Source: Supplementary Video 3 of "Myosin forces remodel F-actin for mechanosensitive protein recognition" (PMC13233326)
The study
The authors anchor purified myosin motors on holey carbon cryo-EM grids, let them act on actin filaments (F-actin), and study filament shape and structure by fluorescence microscopy and cryo-EM.

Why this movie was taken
It checks the 'dual motor' assay live, before freezing. There are no cells. Myosin V (moves towards the barbed end) and myosin VI (moves towards the pointed end) are fixed together to the grid by anti-GFP antibody. Filaments of chicken muscle actin with 10% rhodamine-labelled actin are shown in blue (epifluorescence, 60x objective). The grid substrate, a holey carbon film with nominal 1.2 µm holes, is a bright-field image in grey. Motors are not visible. Left panel: -ATP (motors not activated). Middle and right panels: two +ATP fields. One exposure every 2-3 s; the printed clock runs from 0 to 136 s. The scale bar length is not stated. A white arrowhead added by the authors appears in the right panel.

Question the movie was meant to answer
How do filaments on the dual-motor grid behave over time without and with ATP?

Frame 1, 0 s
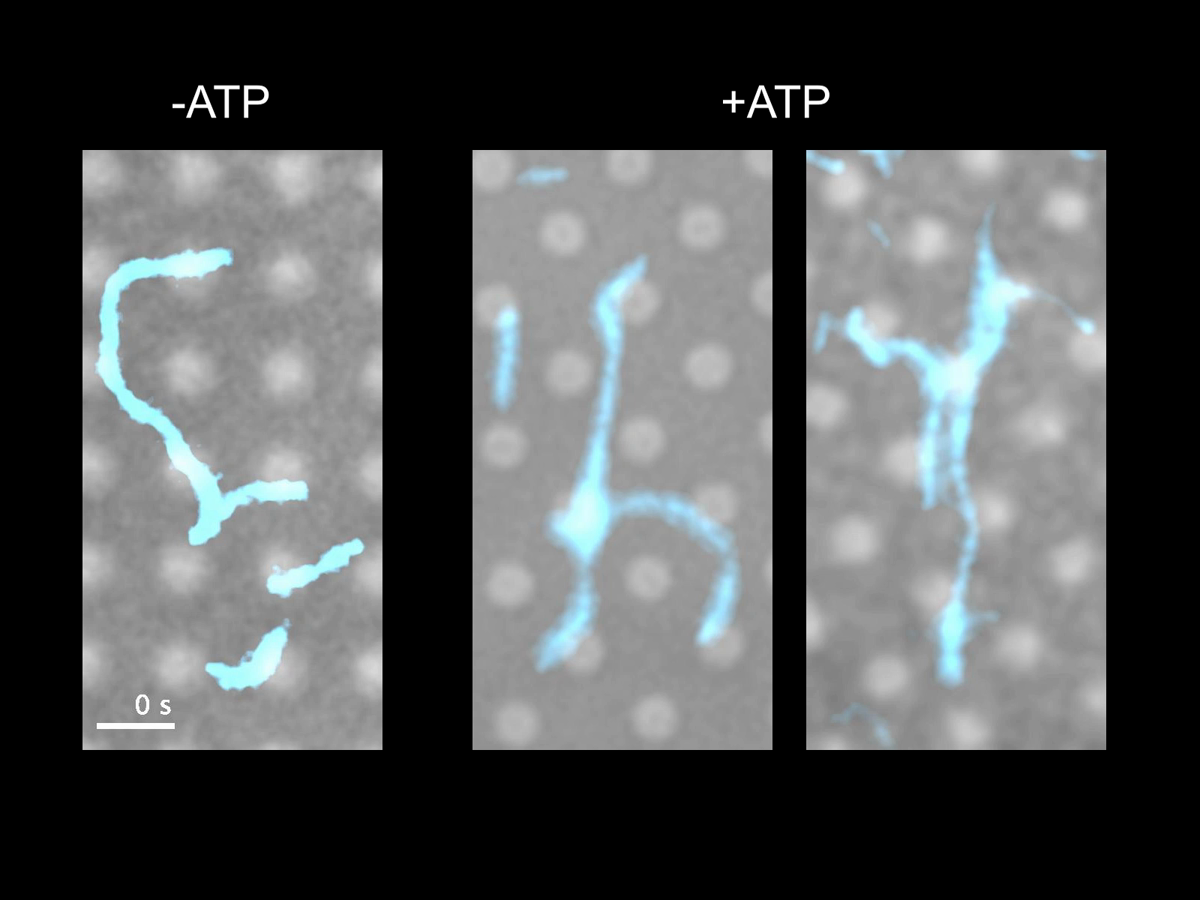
Two motors with opposite directions share the same actin tracks here. Each filament is a polar polymer with a barbed and a pointed end, and myosin V and myosin VI convert ATP hydrolysis into steps toward opposite ends. Because antibody holds the motors on the carbon, they move the actin rather than themselves: myosin V should drive a filament pointed end first, myosin VI barbed end first. A filament gripped by both should therefore be in a tug-of-war, with some stretches pulled taut and others compressed or bent, depending on which motors hold where. Over the holes actin has no carbon beneath it, so those spans are probably freer to deform. Without ATP, myosin heads normally bind actin in tight rigor, so the -ATP field tests whether filaments stay put when anchored but undriven.

At this moment actin lies across carbon and holes in all three fields. The thick strands, bright junctions and side-by-side strands in the +ATP fields are probably bundled or overlapping filaments, since no branching protein is listed. Curved actin is present even without ATP, so a bend alone does not show motor force. One still cannot reveal sliding or tension, and the +ATP motors may already have been working before clock zero.

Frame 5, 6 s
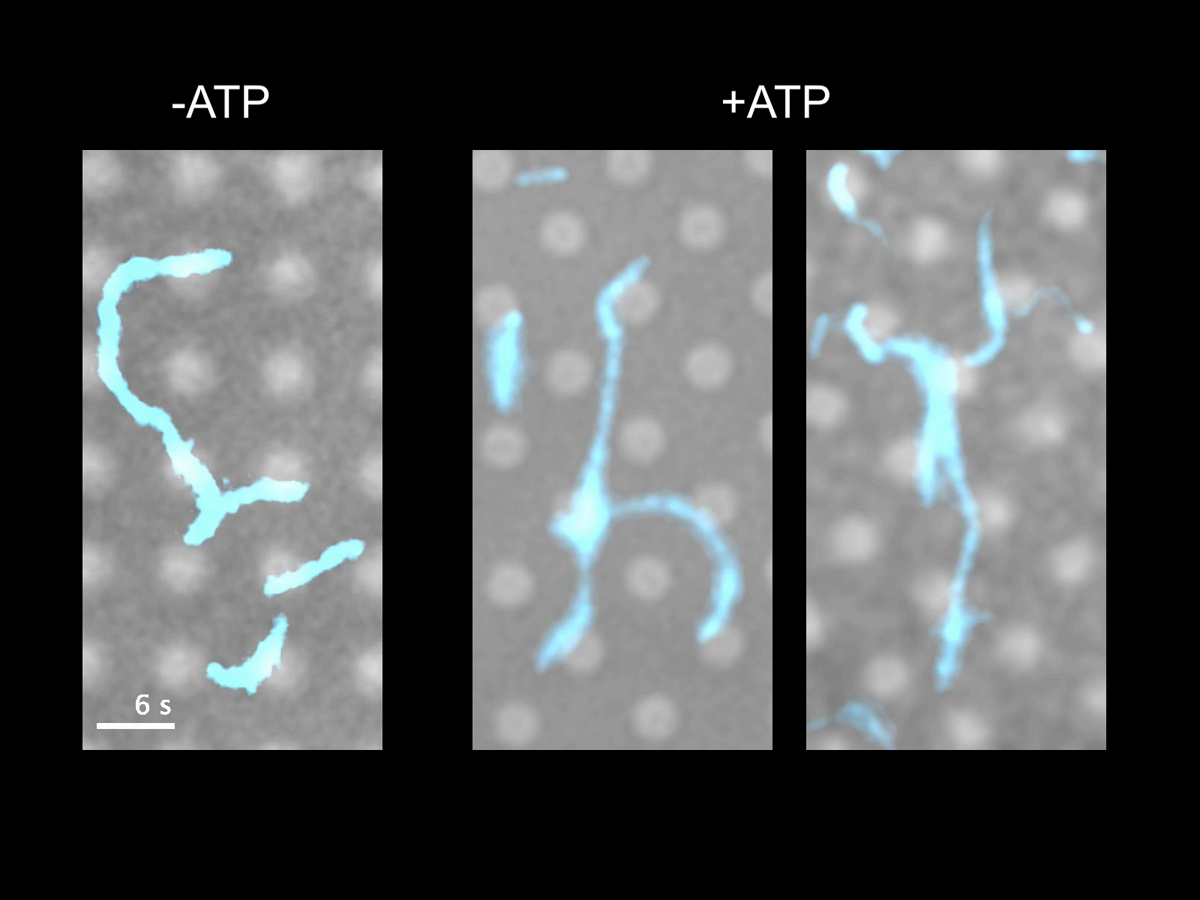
With ATP, the motors let actin be rearranged within seconds, while the undriven filaments keep their paths apart from edge flicker, as rigor anchoring predicts. In the right-hand field the upper strand parts from the central junction. A loose end shows beside it by 2 s, the strand blurs sideways at 4 s, and by 6 s it ends in a free hook, while the long descending strand has swung across to lie against its neighbour. The tail swings aside and returns, so parts of this actin are only weakly held.

ATP releases myosin heads from rigor and powers their steps, so opposing pulls probably dragged overlapping filaments apart. A filament breaking, or simply detaching and drifting by thermal motion, would look similar at this resolution. Another filament enters at the upper left.

The middle network, also with ATP, keeps its layout; only a short neighbouring filament broadens, perhaps wobbling. Balanced forces or firm attachment could hold it, so ATP alone does not guarantee quick movement.

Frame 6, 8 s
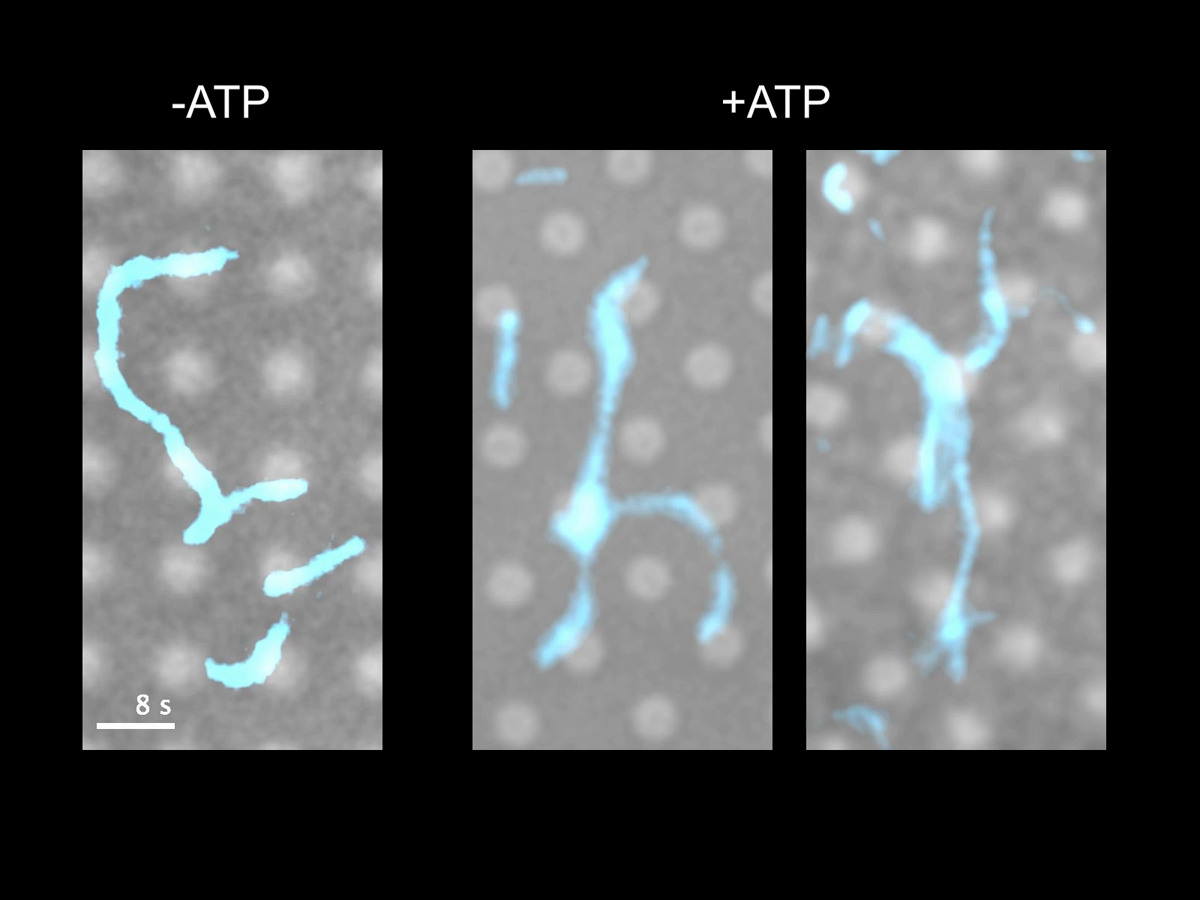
With ATP, the actin keeps changing shape over 2 s while some points stay fixed, as expected if motors hold a filament at some sites and leave slack between them. In the right-hand field the outer segment of the hooked arm, already marked off by a sharp bend, swings to a new angle and now joins the rest only through faint signal over a hole. The arm may be failing at its bend, or two abutting filaments may be separating. The inner part broadens into an arch, perhaps because the long strand's loose upper end sweeps across it, while the junction stays put. The tail splays at its tip: loosely joined filaments, or one swinging during the exposure. Near the upper left, a filament draws into a tight curl, pulling clear of a separate faint filament present from the start; compression by opposing motors could do this, but so could release and recoil.

The middle network now deforms too. Its upper strand bulges to nearly twice its width between held ends while its other strands do not widen, so a loose stretch is probably bowing or flapping rather than leaving focus. The curved arm only thins at its shoulder.

Without ATP, filament paths are unchanged.

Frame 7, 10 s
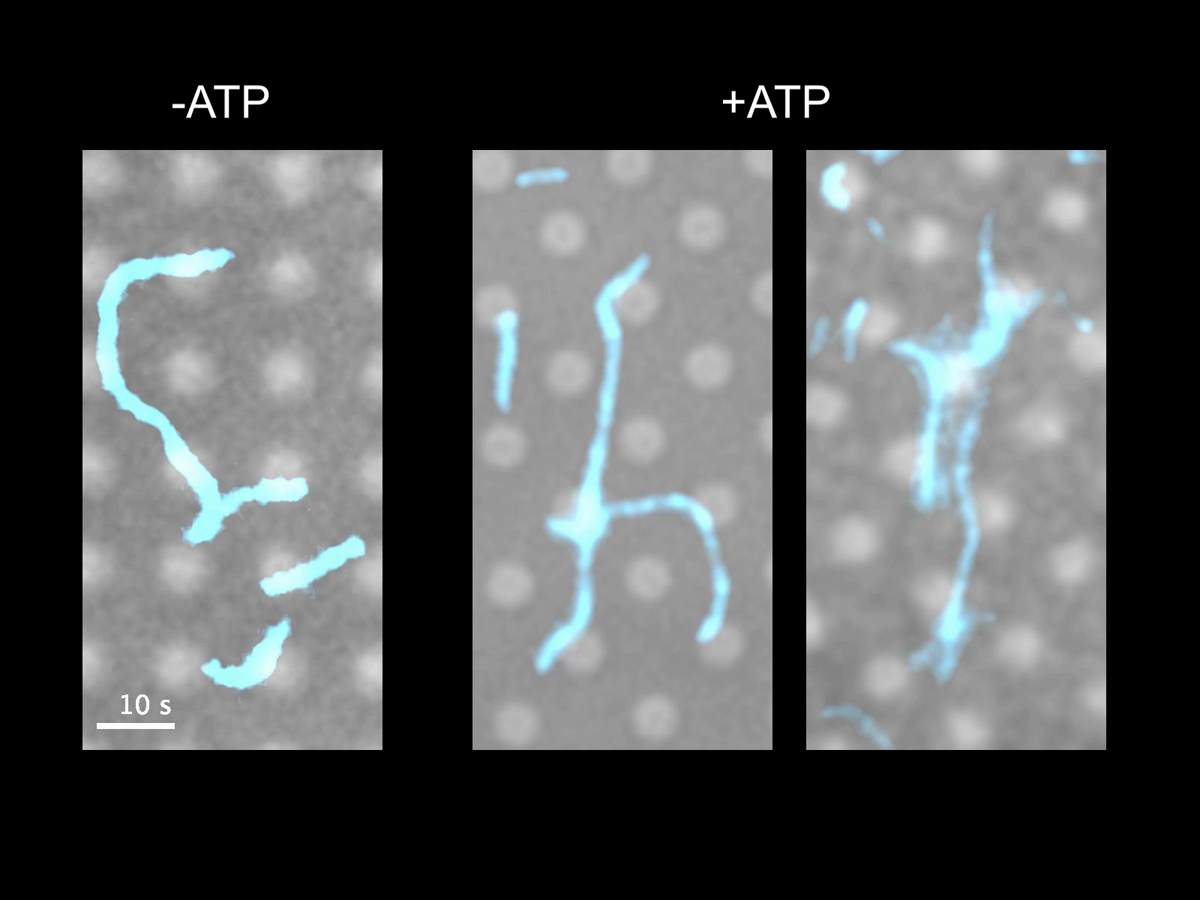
With ATP, the actin network in the right-hand field parts under what is probably opposing pull. The arm that still reached its outer segment through faint signal at 8 s is now in two pieces, with a clear gap where the sharp bend was: the outer segment stays where it was, while the inner part ends in a tapered stump nearer the junction. At the same time, actin broadens into a splayed mass on the upper right arm, and the two descending strands separate, with faint strands between them, as if a loose strand were swinging during the exposure. Motors gripping the outer piece while others drag or compress the rest could sever the filament at its bend or slide overlapping filaments apart; the resolution cannot separate these, and recoil of released slack may add to the speed. Below, a clumped filament opens into a longer, thinner arc.

In the middle field, the upper strand's bulge collapses within 2 s, its ends still held, so slack appeared there and was taken up again at once. The filaments also sharpen together, and the curved arm is continuous, so its thinning at 8 s was probably defocus. Without ATP, rigor-held filaments keep their paths.

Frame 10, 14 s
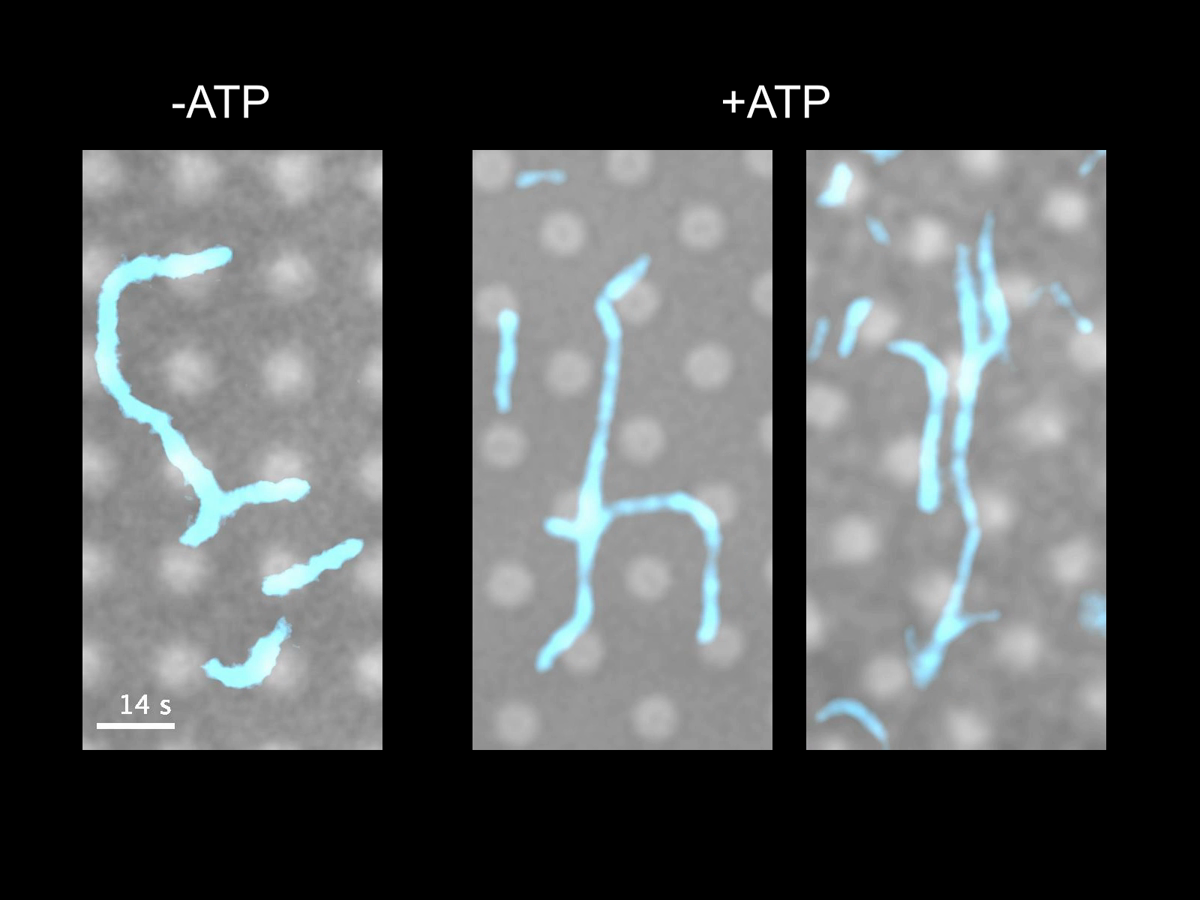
With ATP, part of the right-hand network comes free and is rearranged, while neighbouring actin stays held. By 12 s the shorter descending strand, continuous with the stump of the parted arm, stands clear of the junction as a hook and then keeps its place, while the longer strand kinks beside it. By 14 s that kink has nearly straightened, and the long strand runs up into a two-pronged fork where a single thick arm had been. Motors pulling on separate strands of a loose bundle could part and tauten them this way, though thermal swinging of the long strand's free upper end would look similar. The strands are crisp again, so the splaying I described at 10 s was probably partly motion or defocus blur. The outer piece of the arm stays separate beside its hole. A thin strand that ran from the upper arm to a bright spot also comes away from the arm, its outer end still held.

In the middle field, the outer limb of the curved arm loses its outward bow, its tip barely moving, which fits slack being drawn out between held points. Without ATP, rigor-held filaments keep their paths.

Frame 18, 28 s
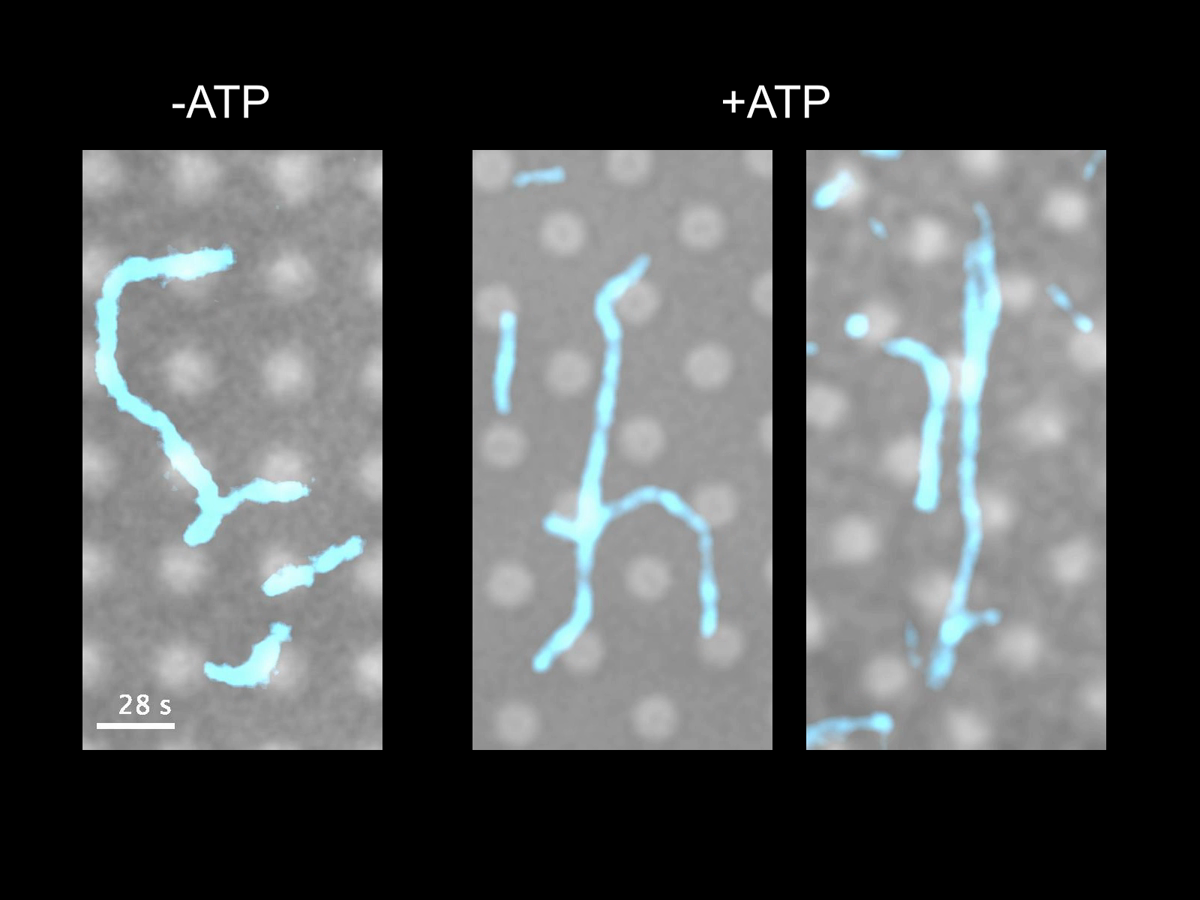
With ATP, the actin now both regroups and stays parted, fitting motor grips that are repeatedly made and lost. In the right-hand field, the two prongs of the fork close into one thick arm by 20 s and remain together, frayed at the tip. Opposing motors may have drawn the strands alongside each other, though thermal swinging followed by capture could do the same. The long strand beneath stays extended, while its tail keeps swinging and splaying, so that end is weakly held. The hook, formed by the shorter descending strand and the arm's inner stump, keeps its shape. The arm's outer piece never rejoins it: it shortens into a compact spot by 22 s beside the same hole, perhaps by coiling or tilting out of the plane about one remaining grip. The break at 10 s has therefore lasted, whether it cut one filament or parted two.

In the middle field, the curved arm rounds its square shoulder by 20 s, then bows nearer the junction as its tip shifts little. Probably an anchor at the bend let go and motors moved the slack along.

Without ATP, filaments keep their paths.

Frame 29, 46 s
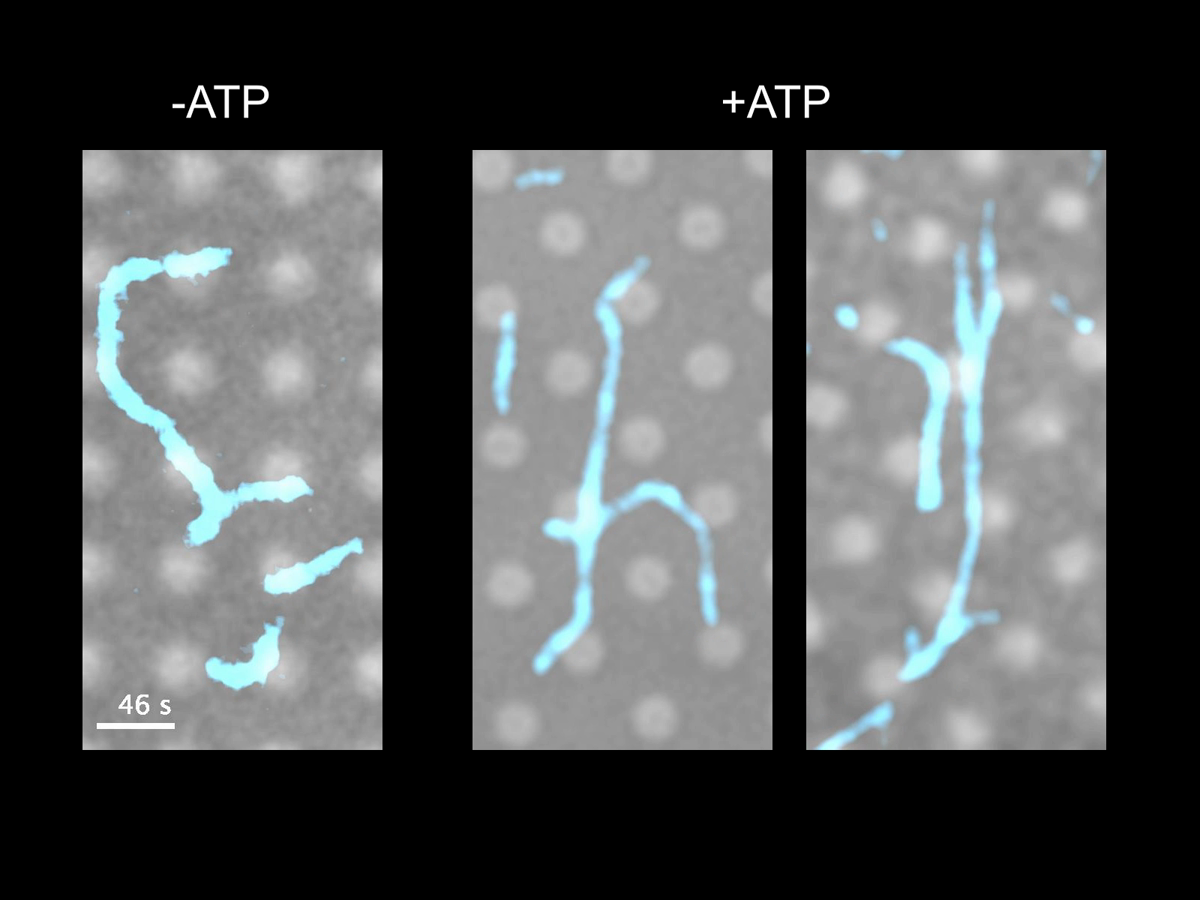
With ATP, the actin in the right-hand field loosens again, so the bundling I described at 28 s was reversible. The thick upper arm stays closed until about 40 s, then its strands part from the tip at 42 s and form a clear fork by 46 s, still joined at the base. Probably motors drew the strands apart once a contact slipped, though thermal splaying of unanchored ends could do the same. The tail hangs straight until 40 s, then swings aside within about 2 s and stays there, merging with a faint short filament; new motor grips may have captured it. Meanwhile the hook hardly moves, so firm and weak attachment coexist. The compact piece of the parted arm wobbles without leaving, which suggests a tether, while the upper-left filament disappears by 30 s, probably by detaching.

In the middle field, the curved arm keeps its shape, but its tip draws in by about a quarter of a hole's width. Subunit loss or slow reeling by motors could do this, or the thin end may simply be dimming. Without ATP, filaments keep their paths.

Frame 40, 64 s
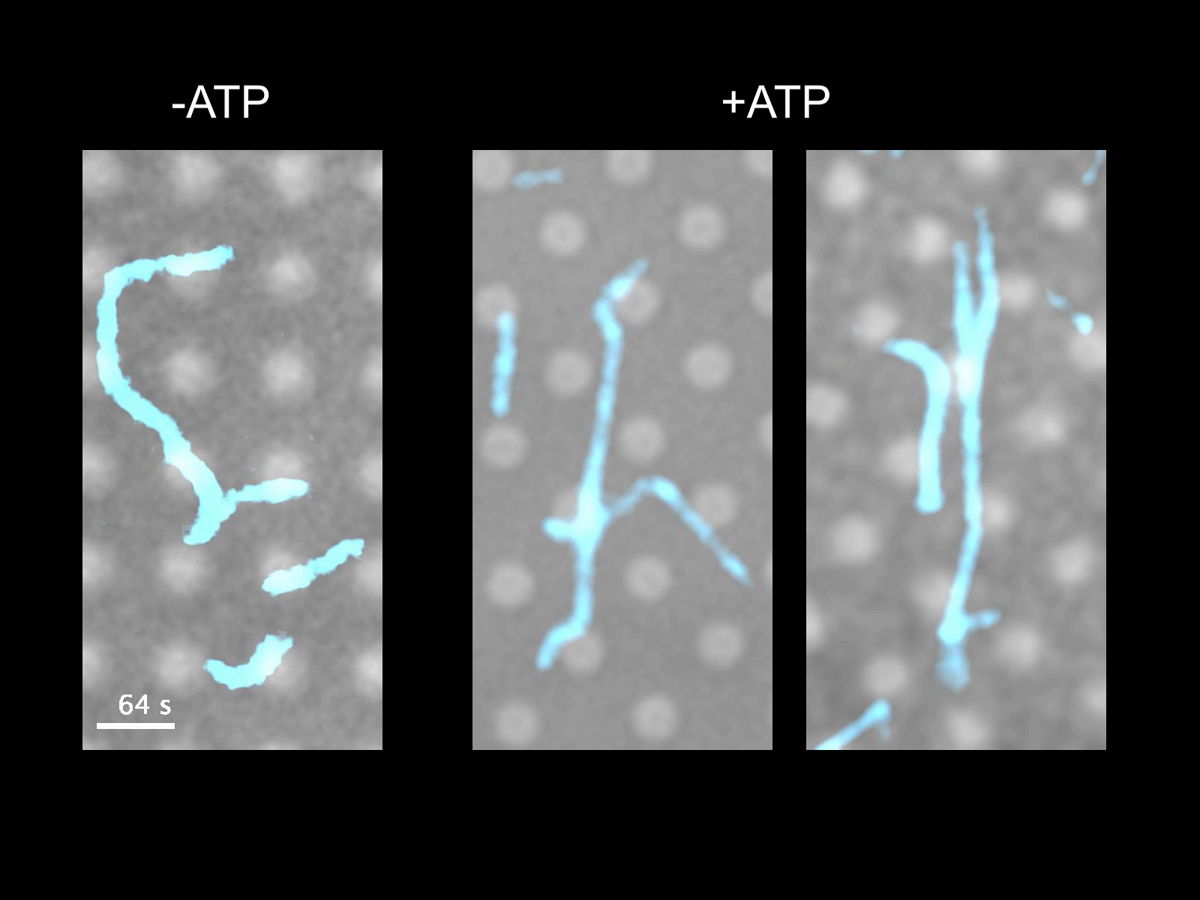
With ATP, a bent stretch of actin in the middle field straightens abruptly, as expected when a stiff filament loses one grip and releases stored bending. The curved arm's outer limb keeps its downward hook until 54 s; by 56 s its tip has swung outward and the bend near the hole is gone. The limb then stays nearly straight to 64 s, while its inner part and the junction hold, leaving a sharper kink at the crest. Probably a motor near the bend or tip let go, elastic recoil opened the limb, and new grips held it. Motors pulling the tip outward could also do this. At 54 s the upper strand briefly bulges between held ends, as at 8 s, so slack recurs at the same stretch. The arm keeps shortening slowly, to roughly six-sevenths of its 28 s length.

In the right-hand field, the tail hooks at its tip by 52 s, extends again by 58 s, then swings back and blurs by 64 s, so the capture I suggested at 46 s was at most temporary. The compact filament is gone by 50 s, probably detached, so any tether failed. The fork and hook persist.

Without ATP, filaments keep their paths.

